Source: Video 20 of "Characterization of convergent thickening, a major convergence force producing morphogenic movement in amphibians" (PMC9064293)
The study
The authors use explants, dissociated cells and mechanical tests from frog embryos to study how the involuting marginal zone (IMZ), a ring of tissue around the vegetal endoderm, moves and produces force around the start of gastrulation.

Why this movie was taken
To look at the contact behaviour of single cells on a cadherin surface. Dissociated deep IMZ cells (the caption says only "dissociated cells"; the tissue comes from a figure legend) were plated on the extracellular domain of C-cadherin fused to the Fc part of IgG. No perturbation is mentioned. It is a single greyscale DIC view from a Zeiss Axio Observer, with no fluorescent marker. It runs from 1.2 h before to 0.8 h after the onset of gastrulation (Stage 10), 20-30 s per frame, played at 6 fps; the file repeats frames (1134, about 227 distinct). No clock is printed. Scale bar 20 µm (white bar, top left).

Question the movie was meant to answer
How do these cells behave on a C-cadherin substrate, and does their shape, protrusive activity or contact with the substrate differ over this period?

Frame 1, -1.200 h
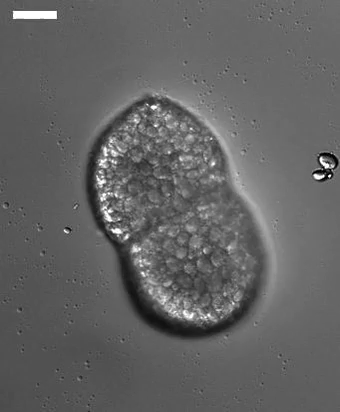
Deep involuting marginal zone cells are large embryonic cells packed with yolk platelets, the maternal food store, beneath an actomyosin cortex that sets their shape. C-cadherin is the main cadherin of the Xenopus gastrula, although pericellular matrix is reported to carry much of the adhesion between gastrula cells (PMC10861091). Its extracellular domains bind like to like between neighbours while catenins link its tail to actin. Here the coated C-cadherin-Fc stands in for a neighbour's surface. A cell on it can spread, extend protrusions or stay rounded, depending on how adhesion and protrusion balance against cortical tension. The movie asks whether that balance shifts around the start of gastrulation, without the surrounding tissue.

More than an hour before Stage 10, two cell bodies, each roughly 60 µm across, lie joined across a broad contact marked by a notch on each flank. They may be two adhering cells or daughters of a recent division; one frame cannot tell. Both are compact and thick, with steep, smooth, convex margins and yolk platelets reaching close to the edge, so the cortex probably still dominates over spreading. Only the free end of the upper cell tapers to a blunt point, perhaps an early attachment or local protrusion. I see no clear lamellipodia or filopodia, although thin ones beneath the cells would be hidden by the yolk.

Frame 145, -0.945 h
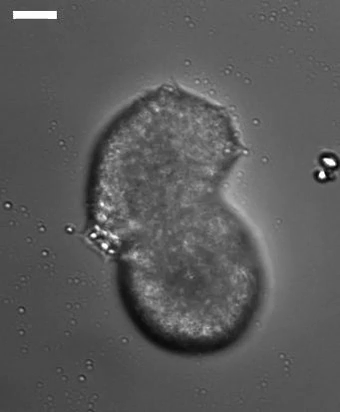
The upper cell has begun to protrude and probably to grip the cadherin substrate, while its partner stays rounded. From about -1.14 h short, fine processes appear at one flank of the junction, apparently from the upper cell. By -1.08 h one reaches roughly 14 µm across the substrate, as a probing filopodium would, and a thin, angular extension follows it from about -1.04 h. By -0.945 h the extension itself reaches roughly 15 µm and is thin enough for individual yolk platelets to stand out. On the opposite flank the upper cell draws out a second pointed corner from about -1.06 h, and its free end gains a small spike.

Straight or slightly concave edges between these points suggest a membrane under tension between local attachments; blebs would be round and smooth. Probably, actin-driven protrusion let cadherins bind the substrate, and catenin-linked contractility pulled the edge taut, although neither is visible here. The notch beside the second corner deepens as the cell bulges outward, but the pair remains broadly joined. The platelets' loss of sharpness is probably a focus shift.

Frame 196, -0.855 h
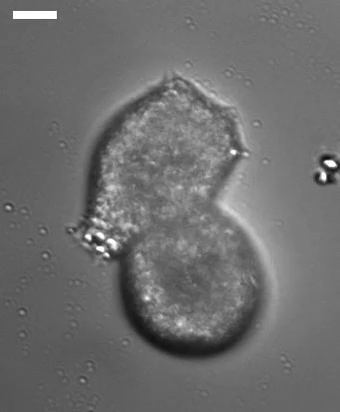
The upper cell is stretching between a few anchor points, while its partner stays round and shows no clear protrusion. Its free end advances about 4 µm in some five minutes and sharpens from a blunt cap into a peak. A spike there lengthens until about -0.90 h, then shortens, yet the peak remains, so the cell body has followed the probing process forward. The flank corner barely moves relative to nearby particles on the substrate, which strengthens the case for a real attachment. The edge from peak to corner stays straight to concave, as expected of a cortex pulled taut between adhesions.

The extension beside the junction persists with a more ragged margin and coarse platelets inside it, so it is still active but gains little ground. The notch on the opposite flank sharpens and the cell-cell contact narrows slightly. The spreading cell may be pulling on its neighbour, or the partner's cortex may be rounding it up; the shapes alone cannot separate these. The pair remains joined.

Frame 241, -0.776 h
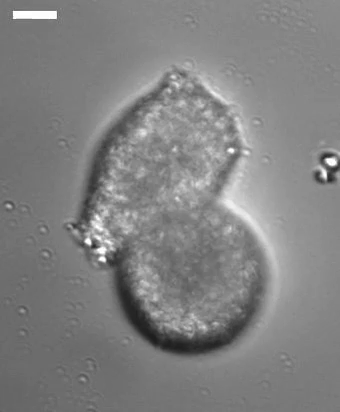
The upper cell keeps elongating away from its partner, and yolk-filled cytoplasm is now moving into its leading peak. The tip gains another 3-4 µm in under five minutes, at nearly the earlier pace. The distinct spike is gone, and coarse platelets now sit close behind a narrower, blunter tip. Probably the tip adheres to the cadherin while actin-driven protrusion, cortical contraction farther back, or both bring the contents forward; these shapes cannot separate push from pull.

The cell's long flank straightens between the peak and the extension beside the junction, consistent with tension between two anchored regions. That extension stays ragged and shifting but hardly advances, and the opposite corner holds its place.

The partner remains rounded, perhaps slightly wider, without a clear protrusion. The earlier narrowing of the cell-cell contact has not continued; if anything the contact is slightly broader. So spreading on the substrate is not visibly peeling the pair apart.

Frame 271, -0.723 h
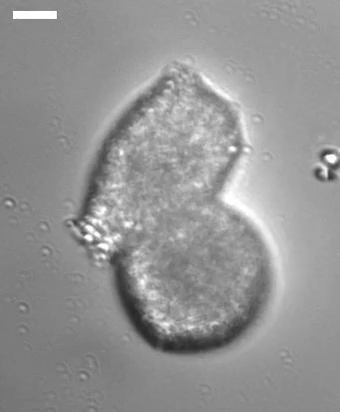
The upper cell's advance is slowing, and its leading tip is broadening instead. Allowing for a small drift of the whole field, the peak gains only about 1-2 µm in three minutes. It changes from a narrow point into a blunter, thin, granular apron, with fine platelets reaching nearly to its edge. Probably the tip is now spreading over the cadherin rather than probing ahead. Growing resistance from the stretched cortex and the two rear attachments could explain the slowdown, but so could an ordinary pause between protrusive bouts.

The flank corner and the extension beside the junction hold their places, while the platelets packed into the extension keep rearranging, so this anchored region remains internally mobile.

The partner widens slightly on one side and keeps a faint angle at its far margin. That may hint at an early local attachment, but it has no clear protrusion. The cell-cell contact keeps its breadth.

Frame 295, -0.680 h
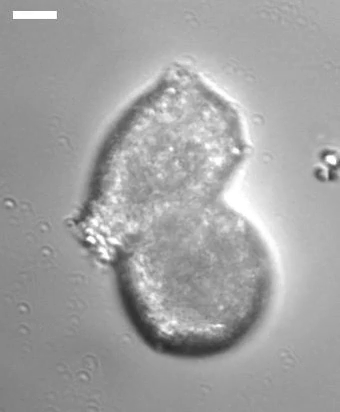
The upper cell has stopped advancing: its leading tip holds the same place on the cadherin for about two and a half minutes, and its thin granular apron neither extends further nor visibly peels back. That continues the slowdown, and fits adhesion and cortical tension being roughly balanced, although a pause in actin-driven protrusion would look the same.

The cell still shifts its contents while its attachment points stay put. Yolk platelets in the extension beside the junction crowd slightly toward the cell body, leaving its outermost corner thinner and emptier, so this region is rearranging or perhaps beginning to withdraw. The long flank bows out a little, which may mean the pull between tip and extension has eased. Platelets in the upper cell look coarser, but a focus change could cause that.

The partner remains rounded with no clear protrusion. A short dark cleft now shows more clearly at the inner base of the extension, probably marking the cell-cell boundary, but the contact is not visibly separating.

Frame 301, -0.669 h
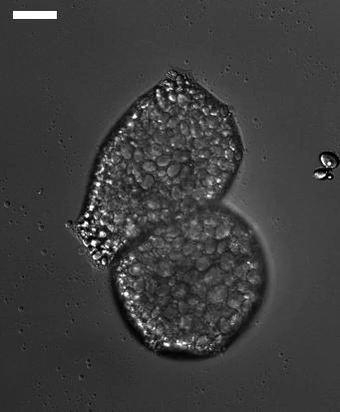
Neither cell visibly moves over this interval. The sudden sharpness comes from a focus and illumination change, so differences in outline can't be read as movement. After allowing for slight field drift, the upper cell's tip and the extension beside the junction keep their places, consistent with continued attachment.

The view now resolves the cells' internal packing. Yolk platelets several micrometres long crowd the cell bodies, while mostly smaller ones line the margins and fill the extension, probably because thin regions exclude larger platelets. Platelets reach almost to the extension's ragged edge, so my suggestion that its corner was emptying and withdrawing is not supported.

The cell-cell boundary now shows as an arc, with the partner bulging into the upper cell. The partner may have the higher cortical tension or internal pressure, though unequal adhesion or overlap in depth could also curve it. The partner's far margin is flattened between two slight corners, hinting that my "rounded" description missed early local attachments.

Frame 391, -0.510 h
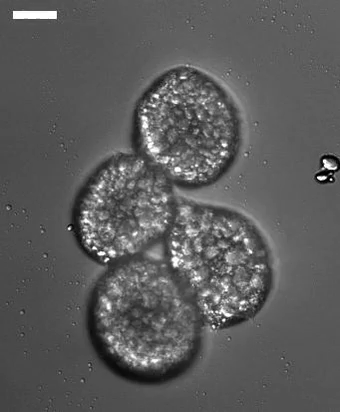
Both cells divide, turning the pair into a cluster of four. The rounded partner goes first: a furrow indents its outer flank from about -0.64 h, a small gap opens by -0.617 h where it meets the upper cell, and two daughters are distinct by about -0.60 h. The upper cell stays elongated meanwhile, although its lower flank corner has rounded off by about -0.59 h, perhaps as it begins to release the substrate before its own mitosis. Its cytokinesis is not recorded: it is a single elongated cell at -0.561 h and two separated daughters at -0.557 h, so the recording skips time there. The daughters lie one behind the other along its former length, so it split across its long axis. Presumably an actomyosin ring drove each furrow.

Division largely resets the upper cell's spreading: only a small point remains of its leading peak, which rounds off by -0.51 h, and its daughters are compact, as expected if cortical tension rises and substrate adhesion weakens. Coarse platelets still mark the former extension. One partner daughter instead forms a small, granular corner beside the furrow, possibly a new protrusion.

All four stay in contact. Near-synchronous division makes the original pair likelier to be sisters, and the earlier stall may have been preparation for mitosis rather than a balance of forces.

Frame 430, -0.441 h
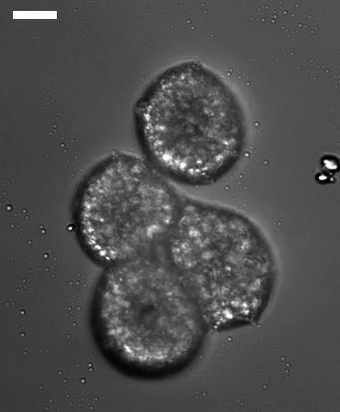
The daughters are resuming protrusion soon after division, while the cluster rearranges. The free upper-cell daughter regains a slight peak at its outer end and forms a small knob-like corner on one flank; its sister raises a fine spike. The partner daughter that had a granular corner now has a second, with a short, straight to concave edge between them, as expected if the margin is held at two attachments to the cadherin. Probably the cortex is relaxing after mitosis, letting actin-driven protrusions and substrate adhesion return. How quickly this follows the upper cell's division is uncertain, because time was skipped at that division.

The gap among the other three cells shrinks and dims until it is barely visible by about -0.464 h. They may be extending their cadherin contacts and drawing together, although softer focus or cytoplasm overlapping the gap could also hide it. Meanwhile the free daughter moves about 2 µm outward relative to particles on the substrate, and the cleft on its inner side deepens, shortening its contact with its sister. Its new attachments may be pulling it away, but cohesion among the other three could also favour separation.

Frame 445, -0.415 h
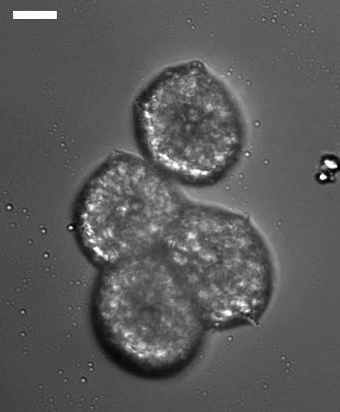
The daughter cells keep re-forming local protrusions after division, and the three-cell junction is tightening. The partner daughter with two corners raises a third, on its outer shoulder. A faint angle there sharpens into a short spike by -0.415 h, and the margin running from it to the neighbouring upper-cell daughter straightens. As at its other corners, that probably means the cell has gripped the cadherin and its cortex is pulling taut. The free daughter's peak becomes a more distinct point and its flank knob flattens into an angle, while its body stays put relative to nearby particles, so its separation from its sister does not visibly progress.

Where the other three cells meet, a platelet-poor patch is still evident at -0.441 h and shrinks to a small dim spot within about a minute and a half. The cells may be sealing their contacts, or yolk may be refilling thin margins that already overlapped there. Slight focus changes blur that distinction.

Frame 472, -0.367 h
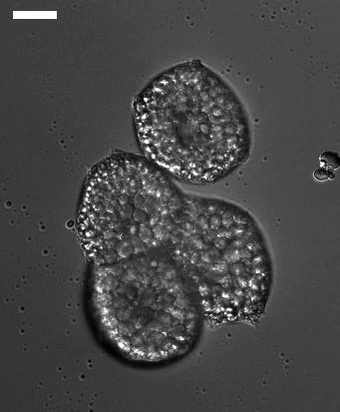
The daughters are spreading again, though unevenly, as individual attachments come and go. The free daughter pushes its outward-facing flank 3-4 µm toward a particle on the substrate, and the margin draws into an angle there by about -0.390 h. With its peak and older flank corner still in place, its outline is now polygonal, as expected of a cortex pulled taut between several cadherin attachments. The partner daughter keeps its two lower corners, but its shoulder spike fades over the same minutes and the edge rounds off, so that grip was probably brief or weak.

The final focus change exposes fine platelets along the ragged margins of the protrusive cells, while the other partner daughter keeps a broad, steep, smooth edge and remains the least spread. The shift also prevents reading small outline changes there as movement.

The three-cell patch widens again from -0.399 h, so my earlier reading of steady tightening does not hold; these contacts fluctuate, or cytoplasm moves above them.

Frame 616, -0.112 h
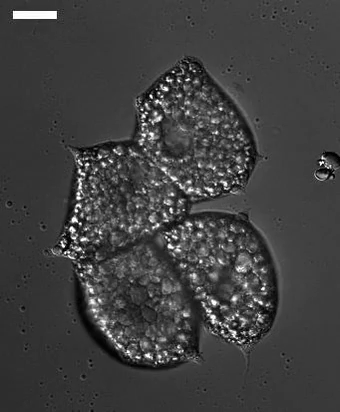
All four daughters are now protruding and pulling into angular shapes, so cortical rounding no longer dominates any of them. The free daughter's sister changes most: its two outer corners advance roughly 10-15 µm, the lower one obvious by -0.240 h, with a straight margin drawn between them. The smooth partner daughter, until now the least spread, raises a corner by -0.282 h that persists for about ten minutes, so its delay was not an inability to grip the cadherin. Its sister regains the shoulder corner, narrows at its lower end and bears a process about 15 µm long by -0.112 h. Because this end has advanced, the process is more likely a probing filopodium than a retraction fibre.

The cluster also rearranges. The free daughter's contact with its sister nearly doubles, correcting my suggestion that they were separating, while the shoulder-bearing cell shifts away and its contact with that sister appears shorter. Substrate adhesion is therefore growing without dissolving cell-cell adhesion. The three-cell patch persists.

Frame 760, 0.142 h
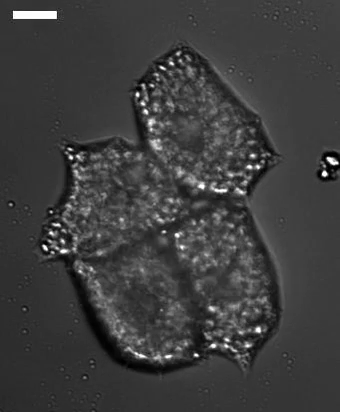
The cluster is closing up while three of its four cells keep spreading on the cadherin. The shoulder-bearing cell and the free daughter narrow the cleft between them, and by about -0.035 h they first touch partway along it, cutting off a small patch of substrate. Their contact then lengthens outward until they appear to meet at the cleft's outer end by 0.142 h, with the enclosed patch still behind. The shoulder-bearing cell also broadens against its smooth sister, filling most of their lower notch. New C-cadherin contacts probably seal these gaps, although thin overlap would look similar. Its long process gives way to a broader, yolk-bearing taper, supporting a probing rather than retracting role.

The free daughter advances its peak about 5-6 µm and its flank corner about 8 µm. Its sister's edge turns concave as platelets collect in a corner that becomes a rounded, narrow-necked lobe, perhaps cytoplasm squeezed outward by cortical tension. The smooth cell's corner blunts after about 0.06 h, leaving only a small point where its neighbour has filled the notch.

These changes span Stage 10 without an obvious switch at onset. Softening focus limits readings of internal yolk.

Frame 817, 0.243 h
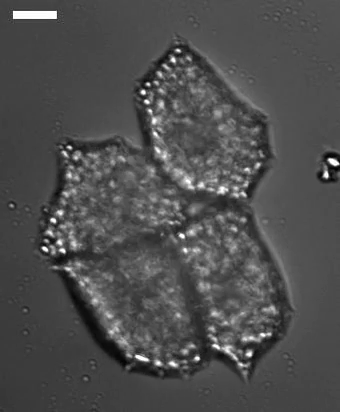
The cluster is in a renewed bout of spreading, and its smooth cell, whose only corner had dwindled to a small point, is probably gripping in more places. By about 0.176 h that cell's lower margin flattens between small points, and fine spikes are visible along it by 0.243 h. At its junction with the free daughter's sister it sends a pointed process roughly 10 µm outward. Its protrusive activity therefore waxes and wanes.

The sister's lobe loses its neck as the concave edge beside it fills outward about 5 µm, so its platelets now run continuously into the body. This weakens my suggestion that tension squeezed the lobe out; more likely it marked an anchored protrusion that the cell has since filled.

The shoulder-bearing cell pushes out a sharp corner about 5 µm, clear by 0.209 h. The free daughter trades attachments: its flank tip blunts and withdraws 2-3 µm late on, while a neighbouring corner and its peak advance about 3 µm.

All four stay joined, and the small enclosed patch persists, so that gap has not fully sealed.

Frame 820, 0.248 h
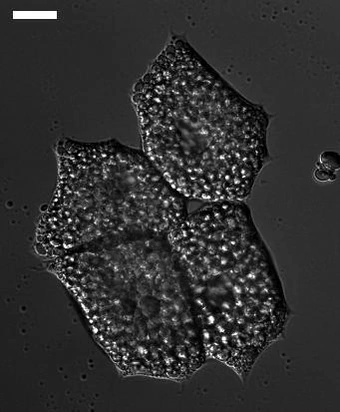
The cells do not visibly move in this roughly 20-second interval; a focus change makes their edges look different, but it now shows how they hold the cadherin. Fine processes a few micrometres long extend from most free corners, with concave margins between many of them, as expected of a cortex under tension between discrete attachments. The smooth cell fits this too: its lower edge is a thin, platelet-filled margin drawn between two points, so it is better spread than its steep outline suggested. The free daughter's blunted flank tip still bears a thin process, so I overstated its withdrawal; that thread may be a remaining attachment or a new probe.

The small enclosed patch resolves as a sharp triangle matching the bare substrate, making a true gap likelier there than overlapping cytoplasm. Platelet-poor central zones in two cells are probably nuclear regions, consistent with interphase. A smooth, round body about 9 µm wide in the smooth cell may be its nucleus, but a very large yolk platelet could look the same.

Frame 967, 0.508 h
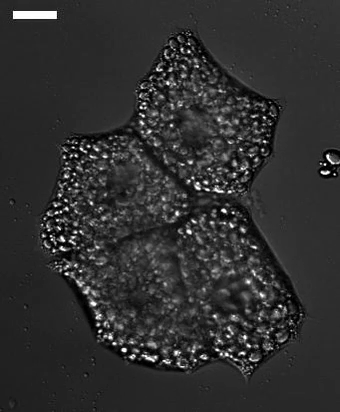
The cluster is exchanging attachments rather than simply spreading, and its cell-cell contacts are remodelling. The free daughter pushes its flank corner about 5 µm outward while its peak shifts sideways and broadens. The edge between them grows more concave, as expected of a contractile cortex held at two cadherin grips. The shoulder-bearing cell advances its outer corner by a similar distance.

The smooth cell does the reverse. Its lower corner is still evident at 0.422 h, then withdraws about 7 µm, leaving a convex margin packed with coarser platelets; local loss of grip probably lets cortical tension round it again.

The free daughter and its sister extend their contact outward by roughly 10 µm. Meanwhile the triangular gap widens by 0.335-0.422 h, thinning the seal beside it, then looks partly filled by granular material by 0.508 h. Thin protrusions may be bridging it, but softer focus prevents calling it closed. Focus also explains some fading of the smooth cell's boundaries, so I can't infer fusion or tighter adhesion there.

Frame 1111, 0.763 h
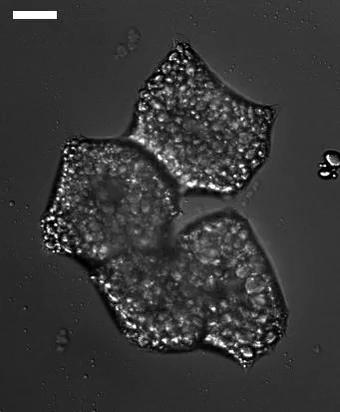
The cluster shifts from spreading to partial withdrawal, led by the smooth cell, which soon grips again. Its pointed process beside the free daughter's sister starts retreating by about 0.55 h, and by 0.62 h its corner is nearly 20 µm farther in. The cell is then compact and convex, with clefts on both flanks and a brief oblique internal line. Cortical tension has probably overcome its local cadherin grips. By 0.653 h, however, the new corner has sharpened to a point, with a fine spike by 0.689 h; the lower margin flattens again and much of the cleft beside the shoulder-bearing cell refills. No furrow forms, so a passing contraction is likelier than mitotic rounding.

The others follow more slowly: by 0.763 h the free daughter's peak and the shoulder-bearing cell's outer flank have pulled back roughly 5 and 7 µm, though several pointed corners stay anchored. The enclosed gap shows bare substrate again once focus sharpens at 0.548 h, so the granular bridging at 0.508 h was not a lasting seal. It shrinks until almost closed near 0.70 h, then opens to the outside after 0.720 h as these two cells draw apart. Fading boundaries between the lower cells may reflect focus, not fusion.

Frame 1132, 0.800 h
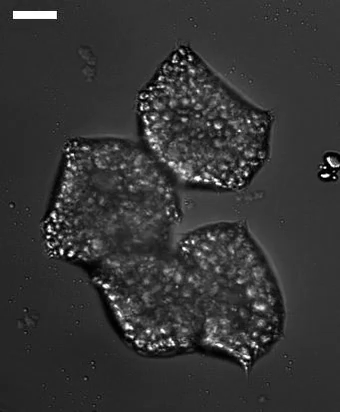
The cluster keeps withdrawing locally, now mainly where the free daughter and the shoulder-bearing cell face each other. Both pull back roughly 4-5 µm, mostly by 0.781 h, and their gap widens from about 6 to 14 µm, exposing bare cadherin. The shoulder-bearing cell's retreating edge leaves a pointed corner with a tiny spike, probably an attachment outlasting its neighbours, while its lower tip narrows into a thread a few micrometres longer, either a probe or a taut tether.

The free daughter also shortens its contact with its sister: the outer end moves inward about 7 µm, and that flank rounds up, though the peak and flank corner remain gripped. Contractility probably outweighs adhesion locally; early mitotic rounding remains possible, but I see no new furrow. The sister and smooth cell barely change.

This single cluster ends still attached, showing fluctuating protrusion and grip, with division as the clearest reset and no abrupt change at Stage 10.

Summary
Deep involuting marginal zone cells balance actin-driven protrusion and cadherin grip, on substrate and neighbours alike, against cortical tension. Two compact, joined cells begin at -1.2 h. The upper sends out fine processes from about -1.14 h, then stretches between attachments until it stalls near -0.68 h, while its partner stays largely rounded. The partner divides between about -0.64 and -0.60 h. The upper cell's division falls in a jump in the recording near -0.56 h. Four compact daughters result, the upper cell's leading peak is largely erased, and small corners and spikes soon return.

Stronger spreading follows: by -0.11 h all four are angular, and by 0.24 h margins run straight or concave between pointed attachments, as expected of a tense cortex held at discrete grips. Attachments keep being exchanged. The smooth partner daughter pulls a corner in by nearly 20 µm by 0.62 h, then forms a new pointed corner by 0.65 h. The free and shoulder-bearing daughters draw apart after 0.72 h, opening the gap between them. The cluster stays joined, shifting locally without clear sustained migration. Actin, cadherin and forces were not imaged, so the mechanism is inferred.

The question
The movie answers this partly. The cells adhere, extend filopodium-like processes, short spikes and pointed or granular corners, and become polygonal; no broad yolk-free lamella is evident. Shape and protrusion do differ over time: smooth and compact (-1.2 h), one cell stretched (-0.723 h), compact again after division (-0.415 h), angular with many corners (0.243 h), then partly withdrawn but still gripping (0.800 h). The cluster's footprint grows by roughly a tenth from -0.37 to -0.05 h and about 15% from -0.05 to 0.25 h, levels off, then falls about 9% after 0.55 h. Spreading thus crosses Stage 10 without an abrupt switch. Focus changes alter measured outlines, so these sizes are approximate. Times are too: the recording skips at least one stretch. Division, time since plating and developmental stage are confounded. Substrate contact is inferred only from outlines, and this is one cluster of touching cells, without a control substrate.

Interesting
1. Division resets spreading. The upper cell is elongated at -0.561 h and two compact cells at -0.557 h, across a jump that hides its cytokinesis; its daughters then re-form corners, so cell-cycle phase may set apparent stage differences. I am confident of the order, not the timing, and moderately so of the cause. Test: image labelled chromatin and actin in many cells, with and without cell-cycle arrest.

2. Sister cells differ. The smooth partner daughter corners late (-0.282 h), lets that corner dwindle, grips in more places by 0.243 h, then contracts and re-grips without dividing (0.55-0.65 h), while its sister keeps protruding. Inherited cortical differences or cell height could explain this; confidence is low. Test: track many sister pairs in 3D with a myosin reporter, including isolated sisters.

3. Substrate grip and cell-cell contact coexist but fluctuate. A gap is first bridged near -0.035 h, lies enclosed at 0.248 h, almost closes near 0.70 h and opens after 0.720 h. The two adhesions may compete for cadherin or tension. I am confident of the reopening, unsure of competition. Test: vary C-cadherin-Fc density while imaging tagged cadherin.

